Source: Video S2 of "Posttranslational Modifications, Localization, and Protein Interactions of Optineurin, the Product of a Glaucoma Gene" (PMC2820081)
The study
The authors examine basic properties of optineurin, a protein linked to normal tension glaucoma, in cultured RGC5 cells and human retinal pigment epithelial (RPE, ARPE-19) cells. They look at its modifications, location, turnover and binding partners, and at how it is distributed when overexpressed as a GFP fusion.

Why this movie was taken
It is part of the live imaging of overexpressed protein. One live RPE cell, transfected with a plasmid encoding wild-type optineurin fused to EGFP, is filmed in a single green channel; green reports the optineurin-GFP fusion, both diffuse and in bright granular structures that the paper calls "foci". No other structure is labelled. There is one panel. Images were captured every 7 s for 23 frames (about 2.5 min in all) and are played at 23 frames per second. There is no printed clock or scale bar. A yellow arrow, added by the authors, points to one bright spot in the first frame.

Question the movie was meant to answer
How do the optineurin-GFP foci behave over time in a living cell, and do their positions change?

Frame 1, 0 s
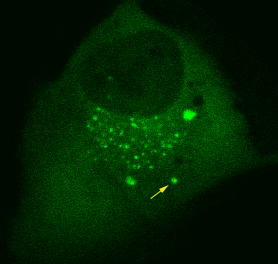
This retinal pigment epithelial cell is making far more optineurin than usual, and the protein is split between a soluble pool and dense foci. Optineurin is a cytosolic adaptor: in other work it binds Rab8, myosin VI, huntingtin and ubiquitin chains, linking membrane carriers to motors and helping to maintain the Golgi, recycle receptors and select autophagy cargo. The fusion's diffuse signal fills the cytoplasm but is weaker in the large oval nucleus, as expected for a mainly cytoplasmic protein, and small round gaps in it are probably vacuoles or lipid droplets.

Dozens of small foci crowd one side of the nucleus, where the Golgi, centrosome and recycling endosomes often lie, so many may sit on membranes there, though no organelle marker confirms it. Three larger bodies lie at the edges of this cluster: the brightest near the nuclear rim, and two farther out, including the arrowed one. They could be clustered vesicles, fused foci or protein aggregates promoted by overexpression; brightness alone cannot separate these.

A single frame cannot show whether the foci are anchored or mobile. Following them every 7 s will test this: directed runs would suggest motor transport, jitter would suggest tethering or confined diffusion, and contacts could reveal merging.

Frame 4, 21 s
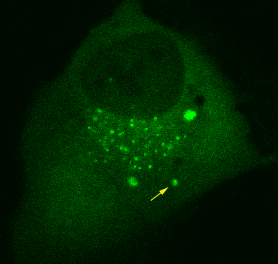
The optineurin foci are moving, but only locally: over 21 s each one shifts by a small fraction of the nuclear width while the cluster keeps its layout. Part of this is a shared shift, since the faint spot over the nucleus and many foci move the same way, so only changes between neighbours clearly reflect motion inside the cytoplasm. Two small foci mid-cluster draw closer without fusing, and an elongated focus beneath the nucleus becomes more compact, perhaps by turning or by its parts changing position.

No focus makes a long run. Kinesin or dynein cargoes in other cells can cover several micrometres in 7 s, so sustained transport is not evident here, though brief runs between exposures could be missed. Tethering to membranes or cytoskeleton, or crowding, probably confines the foci.

The three large bodies, including the arrowed one, stay separate and nearly in place, with no visible uptake of small foci. The soluble pool shows no clear change.

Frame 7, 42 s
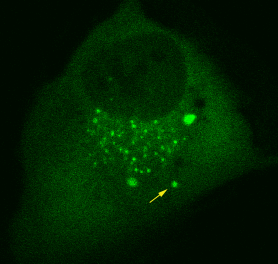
The nucleus and the cytoplasm beside it are creeping toward the optineurin foci, carrying many foci with them. The dark nuclear patches, probably nucleoli, have advanced by about 2-3% of the nuclear width since 21 s, and the brightest body, the nearby vacuole-like gap, the adjoining nuclear edge and several foci move the same way by 2-4%. The foci at the cluster's opposite end barely move, and much of the cell's outline stays put, so whole-field drift cannot explain this. The cell margin flanking the far side of the nucleus begins to pull in, as it would if the cell body were being drawn along. If the nucleus is about 15 µm wide, the speed is one to a few hundredths of a micrometre per second, far below typical fast motor transport. Slow contraction or deformation of the cytoskeleton is the likelier cause, though none is labelled.

Foci also move relative to one another. The close mid-cluster pair pivots without merging, as tethered neighbours might. Three small foci bunch slightly and near the large body beyond them, which hardly moves and takes up none of them. The arrowed body shifts by about 2%, in the same direction as the nucleus.

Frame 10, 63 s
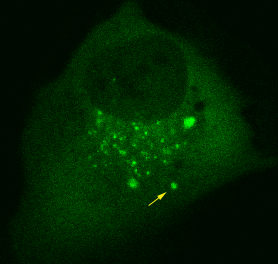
The nucleus keeps shifting toward the foci cluster, carrying nearby cytoplasm with it. Its rim, its dark interior patches, the foci bordering it and the brightest body have moved about 2-3% of the nuclear width, while the arrowed body and the other outlying large body have moved roughly half as far. The cell margin behind it, flanking the far side of the nucleus, retracts over the same 21 s, whereas the margin on another side does not move. This is a local translocation of the cell body, not stage drift, and actin-myosin contraction at the rear is a reasonable guess. The small gaps beside the nucleus ride along with the cytoplasm and remain visible, so a large change of optical plane is unlikely, although some foci dim.

Local motion continues within this slow flow. Two mid-cluster foci close up into one elongated signal, through contact, overlap in depth or fusion. In the trio, the middle focus moves closer to one neighbour, while the third stays apart, undoing the earlier bunching. This fits loosely tethered foci better than steady recruitment to the large bodies.

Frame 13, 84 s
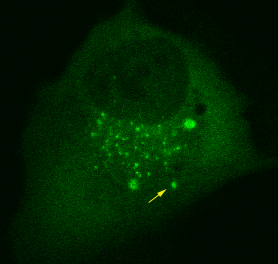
The two mid-cluster optineurin foci that had closed into one elongated signal separate again within 7 s and stay apart. That argues against fusion and favours brief contact or overlap in depth between distinct structures, such as neighbouring vesicles or small assemblies. One focus at the nuclear rim creeps steadily away from its partner by about 3% of the nuclear width, roughly half a micrometre for a 15 µm nucleus. This is too slow for typical sustained motor runs, so it may be carried by slowly shifting cytoskeleton or membrane.

The arrowed body, which has been riding outward with the surrounding cytoplasm, changes behaviour at 84 s: it turns back by about 2% of the nuclear width and lengthens slightly along a line pointing into the cluster, as if a pull from that side had begun. The other outlying large body continues its slight outward drift, so the two now move independently, and neither visibly takes up small foci.

The nucleus advances more slowly, by about 1% of its width. The spot over it slips back a little while the nuclear rim and dark interior patches keep the ground they gained, so the spot moves on its own, inside the nucleus or in cytoplasm above or below it, and is a poor marker for the nucleus.

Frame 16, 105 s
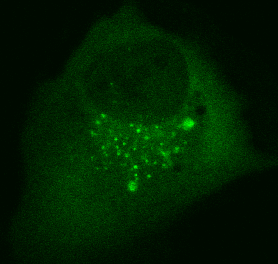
The arrowed optineurin body is drawn out into a thin strand that travels into the cluster, the first long directed run of the movie. By 91 s it has a tail pointing inward and has lost part of its signal; by 98 s the round body is gone, replaced by a faint strand about a fifth of a nuclear width long. At 105 s the strand has left that track: a hazy, branched streak of similar length now lies farther in, overlapping a dim patch that already sat at the cluster's edge and that brightens where they overlap.

The order suggests that a motor, perhaps dynein on a microtubule, pulled out one end and the trailing end then let go, so that the whole structure moved inward. For a 15 µm nucleus the tip advanced at roughly 0.2 µm/s. In HeLa cells most moving optineurin vesicles also head toward the nucleus and Golgi, at about 0.07 µm/s on average (PMC2826298), while long dynein-driven endosome passages reach 1-2 µm/s (PMC3167862). Such stretching fits a membrane tubule better than a solid aggregate, though a liquid-like protein assembly could also deform. The overlap could be passage, docking or fusion.

The other two large bodies persist, though the brightest now has a small protrusion toward the cluster.

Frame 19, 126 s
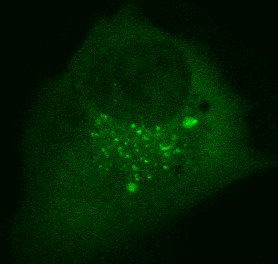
The strand drawn from the arrowed optineurin body completes an inward run and then recoils. By 112 s it lies wholly beyond the dim patch at the cluster's edge, as a curved strand of about its former length reaching toward the nucleus, and the patch remains behind it. The strand has therefore passed the patch as a distinct structure, which argues against delivery of all its contents there. Its leading end gained about a sixth of a nuclear width in this last step, roughly 0.4 µm/s for a 15 µm nucleus, and about half a nuclear width since 84 s. That is directed transport, probably by a motor. At 119 s it has shortened into a bright bent form with its leading end drawn back, and at 126 s it is a short arc turned sideways, as expected if one pull eased and another began. It may be a membrane tubule or another flexible assembly.

The brightest body draws in its protrusion toward the cluster and becomes lopsided, with a brighter lobe on the outer side, so it too is probably deformable or made of several parts. It does not detach a carrier. The remaining outlying body stays round and nearly fixed, with small foci beside it but no visible uptake. The vacuole-like gap stops following the nucleus and moves instead toward the nearby cell margin, partly reversing its earlier path, so it is not rigidly coupled to the nucleus.

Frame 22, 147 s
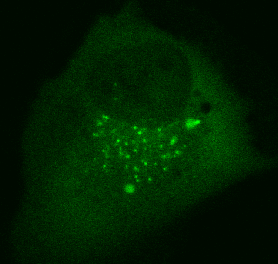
The curved optineurin-bearing strand straightens and then gathers into a compact body, so the structure that ran in from the arrowed site still behaves as something flexible, a membrane tubule or a soft assembly, rather than a rigid aggregate. By 133 s the arc is gone and a beaded line lies nearer the nucleus, beside a faint focus already there. The line becomes a continuous rod at 140 s and a short, bright oval at 147 s. The strand probably swung round, perhaps joining that focus, then recoiled as pulling eased. With 7 s gaps, separate vesicles regrouping or changing depth could look the same.

The brightest body draws its outer lobe into a blunt point facing away from the cluster, supporting deformability, but releases no carrier. The other outlying body stays round yet moves outward by about 3% of the nuclear width, while nearby small foci do not follow, so it is not firmly linked to them. Most small foci keep their arrangement as they shift slightly with the nucleus, so large rearrangements remain confined to a few structures.

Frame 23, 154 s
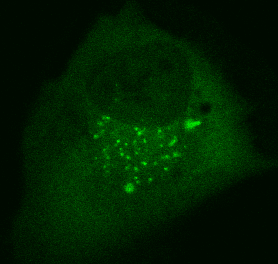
The optineurin structure that ran in from the arrowed site is still changing shape: within 7 s its compact oval thins into a short, bent rod with a hooked end toward the nucleus. The compact form at 147 s was therefore not a stable endpoint. A flexible tubule, a few vesicles held together and tugged by motors, or a soft protein assembly would explain this better than a rigid aggregate.

The brightest body keeps its outward-facing point, now slightly narrower and more distinct from its broad base, but still sheds no carrier. The other large body stays round and nearly in place beside its small neighbours. In the cluster, one short streak resolves into two foci, while most others only jitter. The spot over the nucleus dims, perhaps by leaving the optical plane.

By the last frame, most foci have kept their neighbours while the nucleus and much of the cluster have shifted together by about a tenth of the nuclear width since the start, and the cell margin flanking the far side of the nucleus has pulled in. Against that slow background, one structure has made a directed inward run and a few have deformed. The foci do change position, but neither their membrane identity nor motor pulling is shown directly.

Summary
This retinal pigment epithelial cell overproduces optineurin, an adaptor that in other work links membrane carriers to motors. The fusion protein fills the cytoplasm and concentrates in small foci beside the nucleus, with three larger bodies at the cluster's edges. Throughout, the nucleus and much of the cluster creep the same way, by about a tenth of the nuclear width in 154 s, while the cell margin flanking the far side of the nucleus pulls in, the margin beyond the cluster edges outward and one side stays fixed. This is slow movement of the cell body, probably cytoskeletal. Within it most foci jitter and keep their neighbours, and touching foci can separate again, as a mid-cluster pair does after 63 s.

From 84 s the arrowed body lengthens, becomes a strand by 98 s and runs into the cluster, its tip advancing about half a nuclear width by 112 s. It passes a dim patch at the cluster's edge, then recoils into an arc (126 s), a compact oval (147 s) and a bent rod (154 s). The brightest body draws out a lobe, then a blunt point, while the third stays compact. Motor-pulled membrane could explain the deformations, but no membrane or motor is labelled.

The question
The foci do change position, in at least three ways. Most share the slow drift of the nucleus. On top of it each shifts only locally and keeps its neighbourhood, as comparison of 0, 42, 84 and 154 s shows. The arrowed body first drifts outward with its surroundings, by about 6-7% of the nuclear width at 70 s, then makes a directed inward run at roughly 0.3 µm/s for a 15 µm nucleus. Its original site is empty from 98 s.

The movie clearly answers whether positions change. It only partly answers how the foci behave: sampling every 7 s in one plane of one cell cannot identify every focus between frames, establish fusion or reveal what drives the movement.

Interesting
1. The arrowed body becomes a strand and runs inward (84–112 s), then reshapes without visibly merging with the patch it crosses. It may be a tubular endosome or Golgi-linked carrier. In other RPE cells, overexpressed optineurin foci partly overlap transferrin receptor but largely not EEA1 or Rab5 (PMC2902519). I am fairly sure of the run, though identity across 7 s gaps is inferred, and unsure of membrane identity. Fast volumetric imaging with Rab8, transferrin receptor and Golgi markers, with and without nocodazole or dynein inhibition, would test this.

2. The brightest body forms an outward point (147–154 s) while the other remaining large body stays round. Large foci may differ in composition or in their motor attachment. Some could be soft protein assemblies: in another cell type, expressed optineurin forms foci that depend on ubiquitin (PMC13042857). The difference in shape is clear, its cause uncertain. Photobleaching recovery, a membrane dye and correlative electron microscopy could separate aggregates, liquid-like assemblies and membranes; recovery alone may not, since optineurin on vesicles already exchanges within seconds (PMC2826298).

3. The nucleus and nearby foci creep together as the margin on the nucleus's far flank retracts (0–154 s), which may reflect contraction that moves the cell body. I am fairly confident of the movement, because the fixed margin excludes simple stage drift, but not of its cause. Labelled chromatin, actin and microtubules, with separate actin, myosin and microtubule disruption, would test it.

